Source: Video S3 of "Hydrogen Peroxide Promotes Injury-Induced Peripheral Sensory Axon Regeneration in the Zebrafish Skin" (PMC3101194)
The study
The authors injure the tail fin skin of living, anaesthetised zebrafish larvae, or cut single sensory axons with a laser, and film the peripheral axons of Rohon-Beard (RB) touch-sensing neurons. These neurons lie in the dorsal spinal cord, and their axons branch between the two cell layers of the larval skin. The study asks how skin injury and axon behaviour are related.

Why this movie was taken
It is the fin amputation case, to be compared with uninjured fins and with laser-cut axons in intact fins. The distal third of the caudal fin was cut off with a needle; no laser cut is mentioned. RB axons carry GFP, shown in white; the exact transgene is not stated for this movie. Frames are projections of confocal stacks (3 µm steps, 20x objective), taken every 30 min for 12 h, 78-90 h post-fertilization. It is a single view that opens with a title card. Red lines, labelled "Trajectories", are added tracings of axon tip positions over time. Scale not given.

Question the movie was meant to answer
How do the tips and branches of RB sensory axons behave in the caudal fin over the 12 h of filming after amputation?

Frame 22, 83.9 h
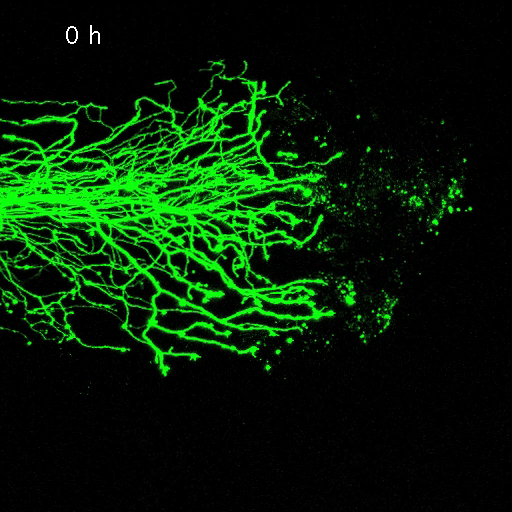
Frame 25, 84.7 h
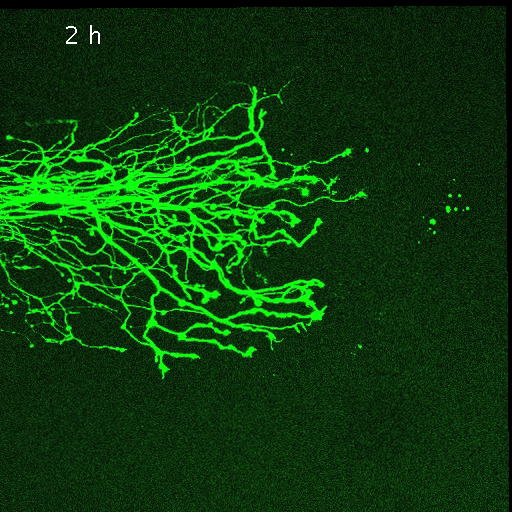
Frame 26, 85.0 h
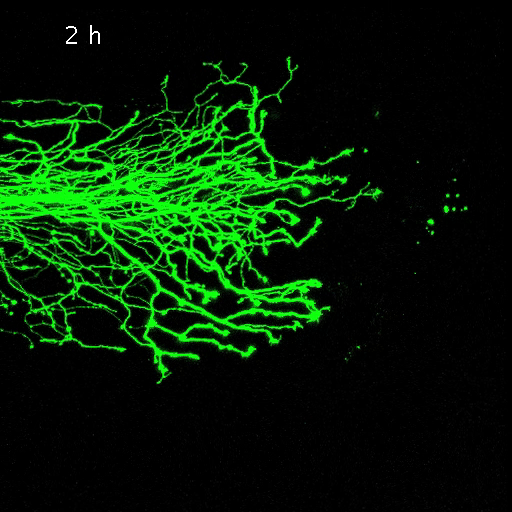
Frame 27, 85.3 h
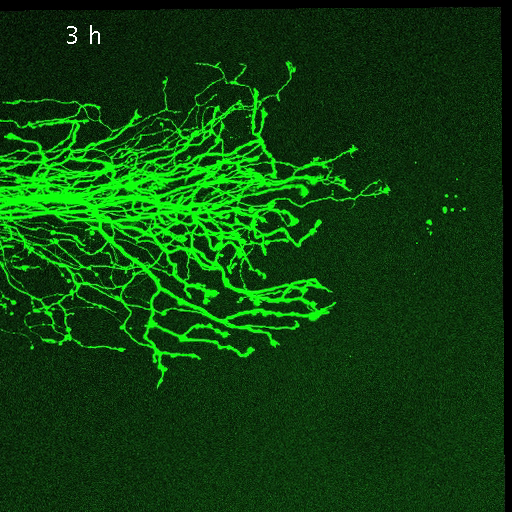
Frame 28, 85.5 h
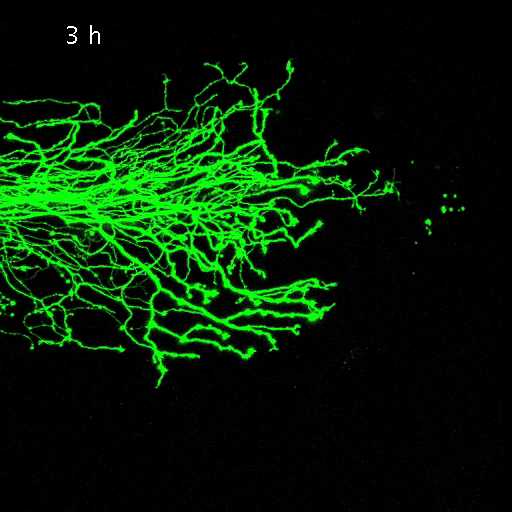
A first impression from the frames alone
A few Rohon-Beard axons start sustained, branching growth soon after amputation, at an age when these arbors are usually fairly quiet. The frames show a thin midline axon, an earlier leader and a dorsal ending lengthening over many steps from about 0.5 to 6 h on the clock, forking and entering skin that held only debris. Their shafts persist and the tips keep gaining ground, so this exceeds simple probing. Background knowledge is that larval skin arbors become much less dynamic by this age. Inference: damaged skin may supply a growth-permissive signal such as hydrogen peroxide, but vacated skin or axon injury alone could also allow the growth.

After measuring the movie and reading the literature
Cut fin skin prompts nearby touch-axon regrowth
After the tip of a larval zebrafish tail fin is cut off, a few touch-sensing axons near the wound lengthen and branch for hours into emptied skin, which is the result the source paper itself reports and attributes to hydrogen peroxide from damaged skin cells.

What this movie cannot test comes first: it is one fish, without a peroxide sensor, a blocker or a skin-only wound, so it cannot show why the axons grow. The only other amputated movie where growth was expected, S10, came out against by measurement, although growth is visible by eye.

What is seen. When the tip of a 3-day zebrafish larva's fin is cut off, touch-axon branches near the cut die back and leave debris. The real time-lapse is frames 21-43, starting about 1 h after the cut. Three of three named leaders, one dorsal, one above the midline and one thin midline axon, lengthen, fork and keep their shafts. New length in the distal window goes from 0 px at frame 24 to 587 at frame 34 and 726 at frame 43; the midline tip gains about 90 px, roughly 70-75 um. Debris spots barely move. After drift alignment the growth remains: 648 px new against 212 lost, almost all on the dorsal and midline front. Dips in single frames are display scaling.

Controls, one fish each. With the same alignment, new minus lost is negative in uninjured skin (S1), after axotomy in intact skin (S2) and after amputation with duox1 knocked down (S7), and positive for axotomy with added peroxide (S6). By eye all five movies fit; by measurement four of five. S10 shows net loss, probably because degenerating fragments count as arbor at the start. My first, cruder measure gave S1 and S7 more new pixels than the main movie, mainly from drift; even aligned, S1 keeps 467 new px.

Best explanation. Wounded skin cells make Duox1-dependent hydrogen peroxide that allows nearby axons to regrow at an age when this is normally limited. In this fish that is inferred. The support is the paper's replicated data: more linear growth after amputation than after axotomy alone, peroxide at the cut edge, block by duox1 knockdown and rescue by peroxide. Whether peroxide acts directly on axons is left open there.

Novelty. None. It is the source paper's title result, and Fig 1D is this very movie. Earlier work had shown that trigeminal axons cut at 78 hpf avoid their former territory, and later work confirms recovery after transection. The first reader's observation is confirmed and its hedged interpretation is supported by the paper's experiments, so interest is low.

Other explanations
(1) Axon injury alone: S2 nets -176 px; reinnervation 14% against 60% (Fig S2). About 4%, though axotomy does raise activity (54.9 against 32.5 um). 
(2) Vacated skin alone: S2's vacated area stays empty to 11 h; cut trigeminal axons avoid former territory at 78 hpf. About 2%. 
(3) Ordinary late development: S1 shows no net gain and minimal growth in Fig 1C. About 1%. 
(4) Drift, focus or scaling: debris nearly static, shafts persist, growth survives alignment. Under 1%. 
(5) Another wound signal besides H2O2, or downstream of it: not tested in any movie opened; about 15% as main mediator. Blood cells not needed in the paper's cloche data (n=9); my S10 check of this is by eye only.

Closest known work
PMC3101194 (opened, the source): same movie, same claim, same mechanism; nothing left as new. 
PMC2805760 (opened, passages): trigeminal axons cut at 78 hpf start new growth but avoid former territory (0.3% reinnervated against 47.5% at 30 hpf); same late restriction, but head neurons and laser axotomy without fin wound. 
PMC11361710 (opened, passages): 3 dpf tail fin transection, sensory axon density at 89.5% of uninjured by 24 h; same recovery, later time points, burn comparison. 
PMC12606303 (search extract only, not opened): fin amputation and redox control of sensory axon degeneration and regeneration.

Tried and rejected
Whole-image shift with a high threshold lost thin branches and let tissue drift count as growth: it gave new >10 px of 175 (main), 334 (S1), 0-5 (S2), 403 (S7), 48 (S10), 139 (S6) at the last frame. Replaced by hysteresis thresholding with debris fiducials and by quadratic alignment for all six movies. Alignment still leaves residual mismatch at the frame edges and at the drifting fin margin in S1 and S7, and S10 stays unreliable. Raised-background frames were discarded. An earlier remark that the slowing agrees with the 1-3-6 h response window is withdrawn.

